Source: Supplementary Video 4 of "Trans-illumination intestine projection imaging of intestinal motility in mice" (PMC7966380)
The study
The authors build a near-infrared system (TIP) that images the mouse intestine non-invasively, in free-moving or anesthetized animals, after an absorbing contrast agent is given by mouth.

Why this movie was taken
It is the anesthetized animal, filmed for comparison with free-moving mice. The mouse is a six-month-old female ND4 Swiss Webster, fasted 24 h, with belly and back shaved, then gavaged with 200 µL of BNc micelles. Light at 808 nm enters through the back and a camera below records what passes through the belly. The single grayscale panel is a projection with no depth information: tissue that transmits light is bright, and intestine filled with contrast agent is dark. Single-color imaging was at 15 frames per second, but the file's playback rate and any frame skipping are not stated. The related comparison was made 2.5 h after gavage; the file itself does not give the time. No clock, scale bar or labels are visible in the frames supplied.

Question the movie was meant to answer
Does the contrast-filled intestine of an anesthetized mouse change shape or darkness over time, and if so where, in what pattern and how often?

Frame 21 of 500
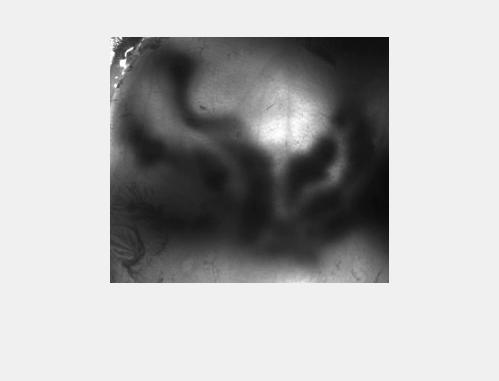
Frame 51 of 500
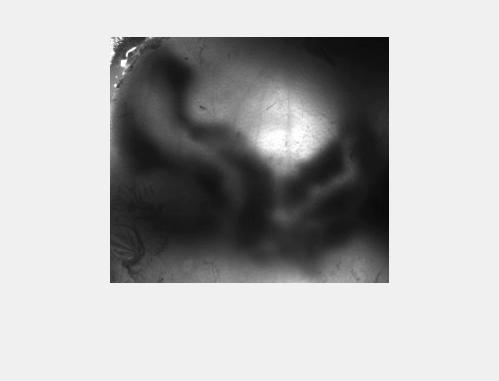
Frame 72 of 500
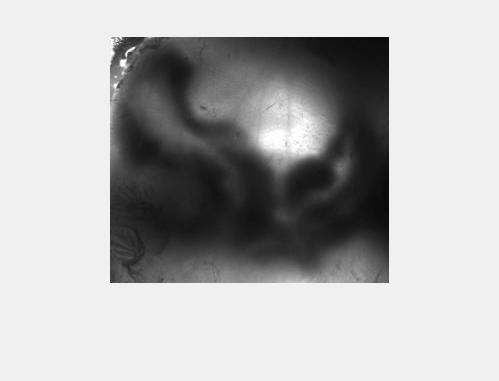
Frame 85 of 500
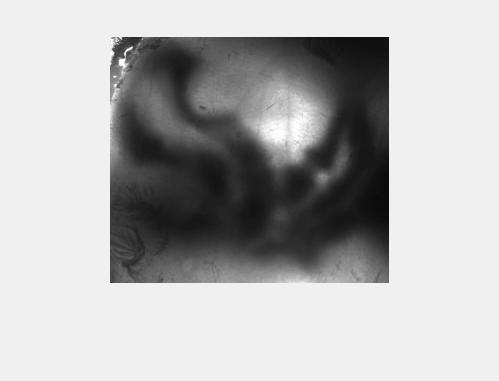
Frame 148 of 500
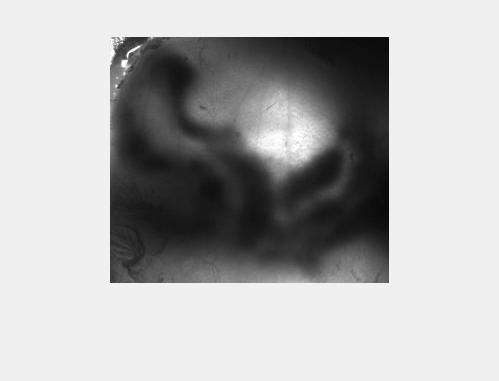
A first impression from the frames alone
Squeeze sites repeat over a longer pattern of about 100 frames: waists alternate between a cleft-side and a flank-side position at unequal intervals. Seen in the frames: the kymograph line through this loop shows two kinds of event. In one, the loop's edge beside the transparent region recedes, near frames 28, 128, 262, 357 and 457; the loop then shows a rounded pocket with a waist on its flank side. In the other, a pale break crosses the dark band, near frames 85, 220, 316 and 415; a small pocket is then cut off close to the cleft. From frame 220 the two kinds alternate at roughly 40 and 55-60 frames, so the same shape returns about every 95-100 frames (222, 314 and 414; 262, 357 and 457). Frames 128-220 break the strict alternation, as if an extra step fitted in. The notes describe a drift of about a tenth of the loop per cycle and jumps of about a quarter. Inference: sites drifting that way should realign after two to three cycles, which would give this longer repeat. Contractions would then form a staggered lattice in space and time, with a slow component near 9 per minute beside the 20 per minute rhythm if frames play at 15 per second. A staggered lattice is expected if a pacemaker wave is gated by a slower rhythm, but a single wave moving past fixed sites with different thresholds could also make it.

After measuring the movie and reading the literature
Gut squeezes form a drifting checkerboard
In one gut loop of this anesthetized mouse, 40 squeezes in 500 frames fall on a staggered checkerboard in space and time, a real pattern that the authors already plot and call segmentation.

The tests that would decide mechanism, nerve block and electrical recording, cannot be run on these files. One test that could be run came out against the claim: the slow peak's power in the real map lies inside the random-position null (0.215 against a 95% limit of 0.248). What survives is the arrangement of events.

The reader noticed that this gut loop does not pinch at one place at one rate. That is right. A brightness map along the traced loop shows 40 constrictions in a staggered checkerboard. Each wave steps toward the midline cleft by about 27 px per 15 frames, and on the next cycle, 40 frames later, the sites lie about 11 px toward the flank. All 40 of 40 events take different nodes of this lattice, and their position scatter, 3.2 px, is below 300 of 300 random-position simulations. The lattice does change somewhat during the movie, and only about four slow cycles were recorded.

The details need correction. Squeeze sites spread along the loop rather than alternating between two places. A fixed line is nearly revisited after 95 or 135 frames, which produces the reader's near-100-frame repeat and the "extra step". The slow period is 113-118 frames, beside 46.5 and 33. Breathing, every 20.7 frames, does not explain it: peaks agree in three map versions, and no locking was detected over 37 events. However, the 40-frame step is near two breaths and one run of six events keeps a similar breath phase.

Two of three other movies opened, both awake mice, show a checkerboard: Video 2 clearly, Video 3 roughly. Video 5 was not testable.

The source paper already has the pattern. Fig. 2d maps this video, and 24 of 24 patches I read from it pair with my events. The authors call it segmentation and cite work on two interacting pacemakers. Supplementary Fig. 11 plots peaks near 0.12, 0.33 and 0.45 Hz, matching this movie at 15 frames per second, though not at the 16.6 implied by Fig. 2d. Supplementary Figs. 9 and 13 were not viewed.

Gating by a slower rhythm is a published proposal but untested here. Neural alternation or two counter-travelling rhythms fit as well; fixed sites fit poorly. The one possible addition is drift of squeeze sites against the wave, and its direction depends on how events are linked. Real, ordinary and already plotted.

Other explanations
1) Enteric neural reciprocal inhibition, or local refractoriness and fluid displacement, giving a staggered pattern without a slow pacemaker. Fits the 40 events equally well; the needed test (nerve block) cannot be run. 0.30.
2) Two counter-travelling rhythms (46.5 and 33 frames) with the 118-frame term as their difference. Any two of the three peaks generate the third, so not separable. 0.15.
3) One wave passing fixed sites of different threshold. Against: sites spread over the loop and shift by about 11 px per cycle. 0.05.
4) Random positions with a minimum spacing on regular waves. Against: residual below 300 of 300 null runs. For: the real-map power ratio is inside the null. 0.03.
5) Breathing artefact. Against: same peaks in 3 of 3 map versions, no detected locking over 37 events. For: the 40-frame step is near two breaths and one run of six events keeps a near-constant breath phase. 0.02.

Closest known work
Nearest: PMC7966380 (source, opened): same video, same map. Left as new: only a numerical lattice description and the possible drift of squeeze sites.
PMC3989585 (Huizinga & Chen 2014, opened): segmentation as slow waves whose amplitude is modulated by a low-frequency rhythm of deep-muscular-plexus interstitial cells. Same proposed mechanism; no in vivo mouse lattice, and its examples include minute-scale clusters.
PMC7494877 (Parsons & Huizinga 2020, passages opened): waxing and waning with a lower sideband at frequency steps in lidocaine-treated intestine; here the upper sideband is larger, and its relation to segmentation is left open there.
PMC4740389 (passages opened): coupled-oscillator model that separates frequency-step modulation from low-frequency pacemaker modulation.
PMC4885742 (origin of segmentation, 2014): tried, not in the open collection. Huizinga 2015 AJP: title only. PMC7817771, PMC3088688: search results only.

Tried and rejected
Two alternating sites: replaced by a continuous spread. A 95-100 frame period: replaced by 113-118. Breathing as the cause: disfavoured, with a weak timing influence still possible. Spectral surrogate on the real map: came out against a significant slow peak. Video 3 traces: imperfect twice. Tests that cannot be run here: nerve block, electrical recording, longer recording of this mouse. Not done: lattice fit and null in Videos 2 and 3, bimodality test, Video 1.

